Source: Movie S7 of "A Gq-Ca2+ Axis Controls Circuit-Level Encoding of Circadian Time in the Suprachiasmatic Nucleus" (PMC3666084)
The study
The authors culture SCN slices from mouse pups (postnatal days 4-6), deliver reporters and designer receptors (DREADDs) with viruses, and image for days to test how Gq, Gs and Gi signalling affect circadian rhythms.

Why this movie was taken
It follows the spatial pattern of a clock reporter across one slice before and during Gq activation. Magenta is bioluminescence from the PER2::luciferase fusion protein. The white spot is the computed center of luminescence (center of mass of the signal) in each frame. Some neurons carry the Gq-coupled receptor hM3DGq, marked with mCherry, which is not shown. The printed label "CNO" marks when its ligand is present (100 nM in the methods). Single panel; no clock, scale bar or orientation labels in the frames supplied. The analysis used 30 min frames, with 3 days plotted before and 3 days in CNO.

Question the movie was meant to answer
How do the distribution of Per2:luc signal and the path of its center behave over successive cycles, and do they differ with CNO?

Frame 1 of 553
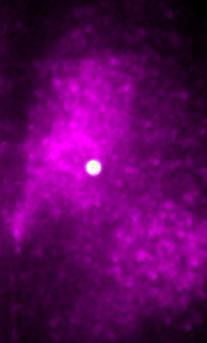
The SCN is the brain's master circadian clock, and this slice holds a network of its neurons, each running its own transcription–translation loop: CLOCK and BMAL1 drive Per and Cry, whose proteins return to the nucleus and shut that drive off about once a day. PER2::luciferase light reports how much PER2 protein each region holds. Neuropeptides keep the cells synchronized, chiefly VIP, whose VPAC2 receptor couples to both Gs and Gq, with smaller contributions from AVP and GRP [PMC4065364]. In other SCN slices they do not peak together: PER2 sweeps across the nucleus as a daily wave, usually starting dorsomedially [PMC3162606]. The experiment will add CNO to activate hM3DGq in some neurons, raising phospholipase C signalling and calcium, and ask whether that reshapes the wave.

No CNO label is shown, so this is the untreated network. PER2 is unevenly shared: one broad domain, tapering to a narrow tail along one edge, is strongest, while a separate group of cells toward the opposite end glows more weakly as distinct, cell-sized spots. The center of luminescence lies between them, nearer the strong domain, so the regions probably occupy different phases. Differences in cell density or expression could also produce this pattern; only following the cycle will distinguish them.

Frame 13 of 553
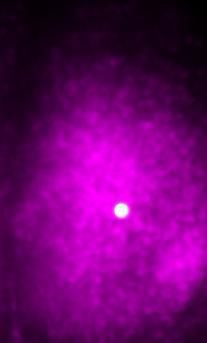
Cells across the SCN are passing through the PER2 cycle in staggered order, so the peak of PER2 travels although the neurons stay put. The far end of the initially strong domain and its narrow tail fade, while the central tissue and then the more weakly lit group at the opposite end gain signal. The center of luminescence follows toward that group, barely moving at first, fastest midway and slower by the end.

This steady handover favours the phase-difference reading: fixed differences in cell density or expression could not by themselves redistribute the light. In the early cells, PER2 is probably being degraded after CK1 phosphorylation and ubiquitination while repression limits new synthesis; later cells are still accumulating it. Per-frame brightness scaling, if used, would make these changes relative rather than absolute.

No CNO label has appeared, so this is the network's own spatiotemporal order, presumably maintained by neuropeptide coupling.

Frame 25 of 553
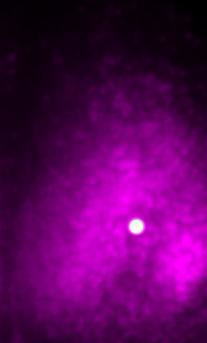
The early SCN cells are now well into their falling phase while the late group approaches its maximum, so the PER2 wave is in its second half. Tissue on the early flank darkens progressively, and the edge of strong signal retreats inward until only a slanting central band remains. Meanwhile the compact late group brightens to match or exceed that band. The center of luminescence keeps drifting, and its path bends toward this group as the early side stops contributing.

A dimmer gap persists between the band and the late group, so the light does not spread as one continuous front. This fits cells running their own loops at different, coupled phases better than a substance diffusing across the slice; the gap may simply hold fewer strongly reporting cells. On the early flank, PER2 loss is probably outpacing synthesis.

No CNO label is present, so this phase order is still baseline. Whether the center returns along the same path requires the next cycle.

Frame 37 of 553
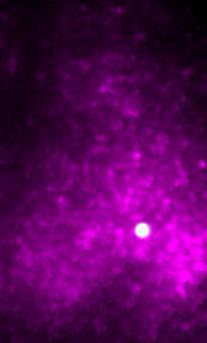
Most SCN cells now appear to be descending toward the PER2 trough, leaving the late group as the strongest domain. The central band loses its smooth glow and breaks into separate cell-sized spots, while the late group stays bright and its strong signal spreads along its flank. In falling cells, PER2 turnover is probably outpacing synthesis while residual PER–CRY still represses CLOCK–BMAL1.

Single cells also emerge in the previously dim far tissue, and several keep their positions over successive frames, so they are probably real neurons rather than noise. They may be early starters of the next cycle, or cells with high basal PER2 unmasked as the shared glow fades. The grain suggests low total light stretched by per-frame scaling, so their brightening may be only relative.

The center of luminescence stops advancing midway, then turns slightly back toward the far tissue while shifting to the late side. This could be the turning point of its daily path, still without CNO.

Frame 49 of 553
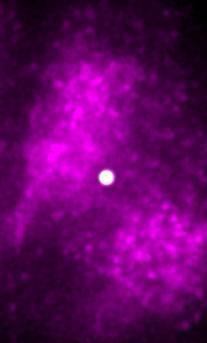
The SCN's early region has begun its next PER2 cycle before the late group has finished the last one. At first the central band and neighbouring diffuse tissue keep fading, leaving the late group as bright single cells. PER2 then rises in two separate places, the far tissue and a patch on the early flank, which grow together and regain the narrow tail. In these cells repression by PER–CRY has probably lifted, letting CLOCK–BMAL1 drive Per2 again. Two separate starts suggest locally timed cells rather than one spreading source, and the persistent far cells now look more like early starters.

The center of luminescence went further into the late group before reversing, so the turning point came later than I suggested. Its return is fast, then slows, because light is handed between regions rather than passing back through the central band. The opening pattern recurs after 48 frames, about 24 h at 30 min each, still without CNO.

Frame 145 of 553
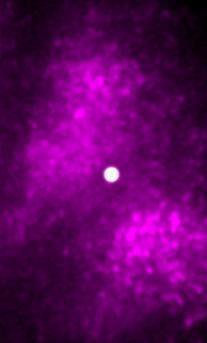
The SCN network has run two more untreated cycles and kept its phase order, so the PER2 wave is a stable property of the tissue rather than a transient left from culturing. At matching times of day, 48 and 96 frames later, the early domain and the late group glow in nearly the same places, and one bright early cell reappears at the same spot a day apart.

In the latest cycle, PER2 again passes from the early flank through the broad central tissue to the late group. The center of luminescence takes most of the day to go out, then returns within about 3 h once the early side restarts. The far tissue visibly leads that restart, with the flank following, which weakens my idea of two simultaneous starts.

After two days the tail and flank are somewhat dimmer relative to the late group, and the center lies slightly closer to it. A period a little over 24 h would leave the tissue marginally earlier in its cycle, though reduced early-domain amplitude is also possible. With no CNO label yet, these roughly three days form the baseline.

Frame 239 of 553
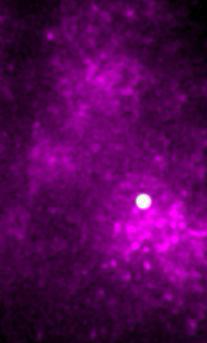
The SCN network completes about two more cycles without a CNO label, so the untreated baseline lasts nearly five days, not the three I suggested. Its order still holds: PER2 rises in the far tissue and flank, fills the central band, then lingers in the late group. After the last 48 frames, the center returns almost exactly to its place, indicating a period near 24 h. The earlier-looking phase here, compared with two cycles ago, comes largely from sampling about 1 h short of two full days, so it is not evidence of lost early-domain amplitude.

The center traces an open loop. It travels most of the way out in about 9 h, drifts sideways for another 9 h while the central band and late group overlap, then returns quickly by a different route. A loop fits restart of the early cells better than a wave reversing through the tissue. Coupling, probably including VIP signalling, presumably keeps these phase offsets stable, giving a firm reference for judging Gq activation.

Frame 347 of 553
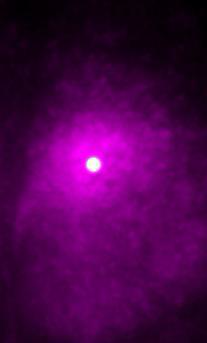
The SCN network has run a little over two more cycles with its phase order intact and no CNO label visible, so this still reads as baseline, now about seven days long at 30 min per frame. Over the latest day, PER2 builds beside the early flank and tail, spreads through the central tissue, then fades there while the late group persists. Far tissue restarts before that group has finished. One full day brings the center back almost exactly.

The order is stable, but the balance between regions is drifting. The late group's peak share of the light has fallen by about a fifth since the first days, while the central tissue's has risen by a similar amount. The center therefore ventures less far into the late group and turns deeper in the early side. Near the trough, that smaller late excursion can make the center look further into its return even though restarts stay about 24 h apart. Slow changes in cell health, expression or coupling could each cause it.

Around its PER2 peak, the central tissue extends along the early side while the late group brightens across the dim gap, so two territories overlap. This helps explain why the center lingers for about 9 h between fast legs: it averages both regions rather than tracking one moving front.

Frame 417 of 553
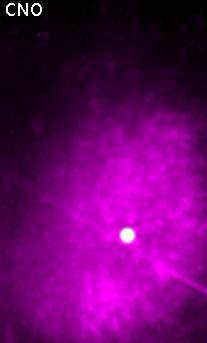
The SCN's daily PER2 handover breaks down here, and the break begins before the CNO label appears. The tissue's light redistributes abruptly within one frame, right after the previous view, with a slight image shift, as if the slice had been handled. For the next 9–10 h the network still resembles the day before, with a slanting central band and the late group separated by a dim gap. Then band and late group fail to fade, signal fills the gap, and a patch beyond it brightens until it is among the strongest regions. The trough due near frame 382 is missing; the far tissue does not restart and the early flank regains only about half its usual signal. The center makes its normal outward leg, then hovers for about 25 h instead of completing the late excursion and fast return, and finally drifts toward the patch.

The label first appears at frame 386, eight days in and about 19 h after the jump. In the companion Cry1 recording, the largest jump falls exactly on the label's first frame, so CNO may have entered here at the jump with the label set late; a handling or medium effect is also possible. If CNO is the cause, Gq activation probably raises calcium and drives Per2 through CRE sites at the wrong phase. In other slices, that CRE response spreads to neurons lacking the receptor [PMC4065364]. Per-frame scaling could hide an overall change in PER2. The straight streak lasts one frame, so it is probably a cosmic-ray track, not a neurite.

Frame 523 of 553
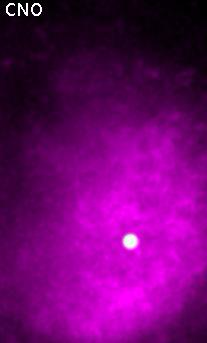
The SCN clock keeps cycling in CNO, but its cells now share PER2 in a different, reproducible daily pattern, so the earlier disruption was not purely acute. About 53 h after the previous view, the patch that emerged beyond the gap is again bright. Over the latest day, PER2 rises in the broad tissue on the other side of the center, peaks there as the patch dims, then falls as the patch recovers. The patch now peaks about 10–13 h after the central tissue, against about 3 h in the untreated days, so the two have moved from nearly in step to nearly opposite. The center makes a narrow out-and-back loop, about a third as long as before and roughly a tenth as wide. It lacks the rapid 3 h return of baseline and ends almost where it was 24 h earlier.

Individual loops are therefore probably intact while their relative phases have shifted. Sustained Gq–calcium signalling may do this partly by changing neuropeptide release, spreading the effect beyond hM3DGq-bearing cells. The far tissue and early flank take only a small part in the new cycle. The smooth glow resembles the untreated network at its daily peak; what is missing is the deep, grainy trough. That fits tissue-wide PER2 never falling as low, because regions out of step fill in for one another or individual rhythms weaken. Single-cell traces would be needed to tell.

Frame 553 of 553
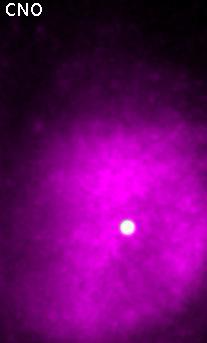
The SCN in CNO is repeating the first half of its altered daily handover, which supports a lasting change in phase relationships rather than damage to the clock. Over about 15 h, the CNO-emergent patch fades while PER2 builds in the broad tissue across the center, peaks near mid-interval and then begins to shrink and turn grainy from its outer margin. A cluster on the flank stays bright as the tissue between it and the band dims, so not every region follows one front.

The center moves out for roughly 7 h, then slows and shifts slightly sideways. The recording stops before the patch recovers, so this cycle's return is unseen.

The individual loops probably still run, while Gq–calcium input and altered neuropeptide release hold them at new relative phases. After more than three days in CNO, the short path has not reverted to the wide baseline loop. Without washout or a vehicle slice, slow culture drift cannot be fully excluded, but the abrupt onset argues against it.

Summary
SCN neurons each run a transcription–translation loop in which CLOCK–BMAL1 drives Per2, and PER–CRY later represses it. Neuropeptide coupling is known from other work to keep these loops synchronized. Timing below assumes 30 min frames.

For just over seven days, PER2 passed daily through the tissue in fixed order. It rose in the far tissue, then the early flank and tail, filled the central band and lingered in the late group before the early cells restarted. The center of luminescence followed an open loop, with a fast outward leg of about 9 h, about 9 h of sideways drift and a return of about 3 h. Restarts came about 24 h apart, although the late group's share of light slowly fell by about a fifth.

The light jumped abruptly at frame 348, and the pattern departed from baseline about 10 h later; the CNO label appears only at frame 386. The trough expected near frame 382 is missing. Rhythms then resumed with a different spatial order and a short, narrow center path that persisted to the end. Gq–calcium signalling probably shifted the cells' relative phases while their loops kept running.

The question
This movie answers partly. Before the break, the distribution and center path repeat clearly: frames 1, 49 and 145 show similar early-domain states, and the late-group extreme comes near frame 42 and recurs daily. In CNO (frames 417–553), PER2 alternates between a patch beyond the former gap and broad tissue across the center. The early domain and tail stay dim, and the center's daily excursion is about a third as long. So both features differ with CNO, and the new pattern recurs.

The cause is less certain. The change starts before the label. In the companion Cry1 recording the largest jump coincides with the label's first frame, so CNO probably entered here at frame 348 and the label is late. Handling, movement or medium effects at that jump cannot be excluded without a vehicle slice. In other slices, Gq activation lengthened period, lowered amplitude and reprogrammed the wave, and the new state outlasted CNO washout [PMC4065364], which supports the Gq reading. Per-frame scaling hides amplitude changes here.

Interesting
First, the CNO patch is not newly rhythmic. It cycled daily throughout baseline, peaking about 3 h after the central tissue; in CNO it peaks about 10–13 h after. Its average share of the light also rose. Gq therefore seems to rephase existing oscillators there. I am fairly sure of the phase change, less sure of any true gain in PER2. Unscaled photon counts, aligned with hM3DGq–mCherry, would test it.

Second, cycles may lengthen in CNO, but not equally. Patch peaks lie about 26 h apart, while central-tissue and center-path repeats lie nearer 24.5 h, against about 24 h before. Regions may be only loosely coupled, so their phase gap could still be growing. Confidence is low, with only about three cycles. Longer recordings with vehicle controls and washout would settle it.

Third, the early domain stays dim and the grainy trough disappears in CNO. Grain belongs to the untreated trough, when light is low and stretched by scaling, so its loss means the tissue no longer reaches that state together. Early cells may have lost amplitude, or regions may have moved out of step. A small focus change at the jump could add to it. Single-cell traces with a fixed focus reference, and VIP- or AVP-receptor blockers, would separate these and test whether peptides spread the effect.

